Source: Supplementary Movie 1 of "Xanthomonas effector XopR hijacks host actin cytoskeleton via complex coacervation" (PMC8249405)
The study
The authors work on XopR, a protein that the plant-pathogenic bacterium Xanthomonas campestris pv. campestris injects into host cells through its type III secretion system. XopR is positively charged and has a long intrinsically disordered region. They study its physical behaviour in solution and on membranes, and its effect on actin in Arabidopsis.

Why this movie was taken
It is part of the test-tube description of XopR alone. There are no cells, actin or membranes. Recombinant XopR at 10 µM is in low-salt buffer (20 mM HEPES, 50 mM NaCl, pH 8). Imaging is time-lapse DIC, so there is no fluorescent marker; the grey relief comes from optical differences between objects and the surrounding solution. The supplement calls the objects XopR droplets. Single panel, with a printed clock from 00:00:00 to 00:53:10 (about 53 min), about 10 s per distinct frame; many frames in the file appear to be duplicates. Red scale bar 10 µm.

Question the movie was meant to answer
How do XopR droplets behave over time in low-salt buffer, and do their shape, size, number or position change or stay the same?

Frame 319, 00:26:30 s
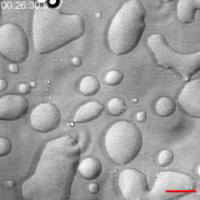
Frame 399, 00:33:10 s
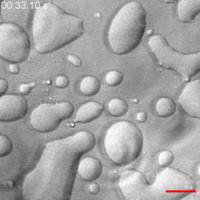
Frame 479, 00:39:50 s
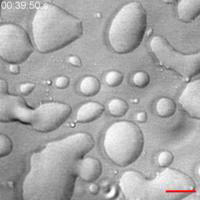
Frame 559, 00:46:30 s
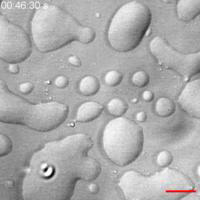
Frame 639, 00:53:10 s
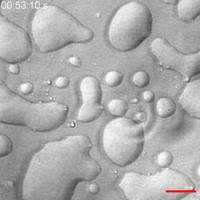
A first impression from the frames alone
Relaxation times run backwards with size: a small fused pair stays elongated for many minutes, while a larger pair rounds within about half a minute. Seen: at 28:50 two very small droplets sit together. By 30:20 they are one short rod, still elongated at 36:20 and a teardrop at the end. The 6-8 µm pair at 4:20 went from neck to shallow waist by 4:50. Established: for free droplets of one fluid, relaxation time scales with size (viscosity x radius / surface tension), so the small pair should be faster. Inference: the glass, not bulk viscosity, sets the clock. Small settled droplets are mostly contact line and thin film, whereas the larger pair was still thick when it fused. A stiffer or different material in small droplets is a less likely but untested alternative. Fusion times from settled droplets in such movies would then give a misleading viscosity.

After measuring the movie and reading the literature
Droplet size does not set merging speed here
A tiny merged protein droplet did stay stretched for many minutes, but the bigger pair it was compared with had only filled its waist, and over nine mergers the filling time showed no significant link to size and a link, found only afterwards, to how late in the movie they happened.

Tests that came out against the claim come first. If small settled droplets relaxed more slowly because of their size, fusion time should fall with size. Over nine fusions it does not, significantly (rho -0.23, p 0.54). And the large pair chosen as the fast case never rounded.

XopR droplets in low salt rain onto the glass, merge with what is there and spread. The tiny pair is real. A droplet settled since about 7:40 was joined at frames 335-339; two lobes and a bridge became one rod in 200-280 s, and the rod shortened from aspect ratio about 2.0 to 1.4-1.6 by the end. It is one fused body: area held steady while the neck filled.

The comparison fails. The larger pair filled its neck in about 40 s but still had aspect ratio 1.77, and a third droplet struck it at 5:20. The reader set neck filling in one against rounding in the other.

Measured to one stage, solidity 0.97, the times run from 20 s (6 um) and 30 s (11 um) to 280 s (4 um and 11 um) and 530 s (under 5 um). The two smallest are among the slowest, so a weak trend is not excluded, but large late ones are slow too. Later rounding took 640 to 5250 s in 6 of 6 bodies, with no size order (rho 0.26, p 0.62).

Clock time orders neck filling better: rho 0.92 in the first seven, 0.68 in all nine. I looked for this afterwards. It loses significance without event J (p 0.13), the last fusion scored quick though still waisted, one early pair of large bodies kept its waist for 5 min by eye, and rounding shows no clock trend (0.09). It weakens my first preference, that landing state was the main variable, which has one event in its key class.

What is seen is slow settled droplets. The cause is untested. Drag on glass is my inference: corners and tips persist at beads, and the paper's force data show XopR coacervate sticks to mica at 50 mM salt. Ageing of protein or surface cannot be separated from time on glass. Heights, passivated glass and suspended droplets are missing. Movie 2 is another system and gave no size test.

In the passages, figure and supplements I could open, the paper reports only coalescence; the Supplementary Information PDF was not supplied. The warning about pinned sessile fusions is already in print, PMC10586374. Low interest.

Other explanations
1) True inverse size law. For: B (280 s) and M (530 s) are the two smallest and slow. Against: rho -0.23 ns; C, E and I; partial size given clock +0.16. 0.06.
2) Bulk viscosity alone, time rising with size. For: rounding rho +0.26, ns. Against: no rise in neck time; corners persist. 0.06.
3) Ageing: later or longer-settled droplets are slower. For: clock rho 0.92 (7), 0.68 (9), and 0.87-0.93 on leave-one-out of the 7. Against: found post hoc; loses significance without J (p 0.13); rounding shows no clock trend (0.09); G, the latest, scored 120 s; the large bodies at lower left (contact about 1:40) still had a waist 5 min later, early in the movie (by eye). As a contributor 0.4; cannot be separated from time on glass.
4) Both-fresh versus settled partner. For: A (1 event, fresh+fresh) quick, M (1 event, settled+settled) slowest. Against: C, settled+fresh, is as quick as A, and its newcomer overlapped its neighbour. 1 event per class, so not a test. 0.3 as a contributor.
5) Unfused neighbours or elongated particle. Against: bridge grows, area 15.1-16.1 um2 held over the first 400 s. 0.02.
6) Resolution artefact in B. Neck loss visible in raw frames. 0.03.

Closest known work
Nearest opened: PMC10586374 (by passage). It states that droplet pinning makes surface tension from fusion of two sessile droplets on a slide an underestimate, and that such droplets stick to most substrates. Same: the finding's practical warning. Differs: not XopR, no size or time comparison in the passages read. Left as new: at most the post hoc slowing with time in XopR, confounded.
PMC11145189 (opened by passage): glass adhesion can alter condensates; for a low-wetting system two passivations gave the same inverse capillary velocity from AR decay against length. Passivated, linear size law.
PMC8514506 (opened by passage): fusion time proportional to R (0.8-8 um), opposite to the claimed order; its introduction notes condensates can become solid-like with time (ageing).
PMC10663989, PMC11480758: seen in search only.
PMC8249405: source, no kinetics.

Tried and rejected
Perpendicular edge tracing jumped between edges. The first watershed leaked for late B; tightened in a check. Tracking of the later A composite failed, numbers not used. Early M frames failed in a check (460 s); re-segmented with clean contours in a check (530 s, same rank). I0 leaked into a neighbour and is excluded. Movie 2 tracker swapped objects. Solidity 0.95 and 0.96 in a check gave size rho 0.13 and 0.36, both ns, but with faulty M values. The landing-state explanation I first preferred was tested against clock time and came out weaker: clock time orders the seven events better, with one event only in the fresh+fresh class. Positive check: the measure picks up A's quick neck filling, obvious by eye.

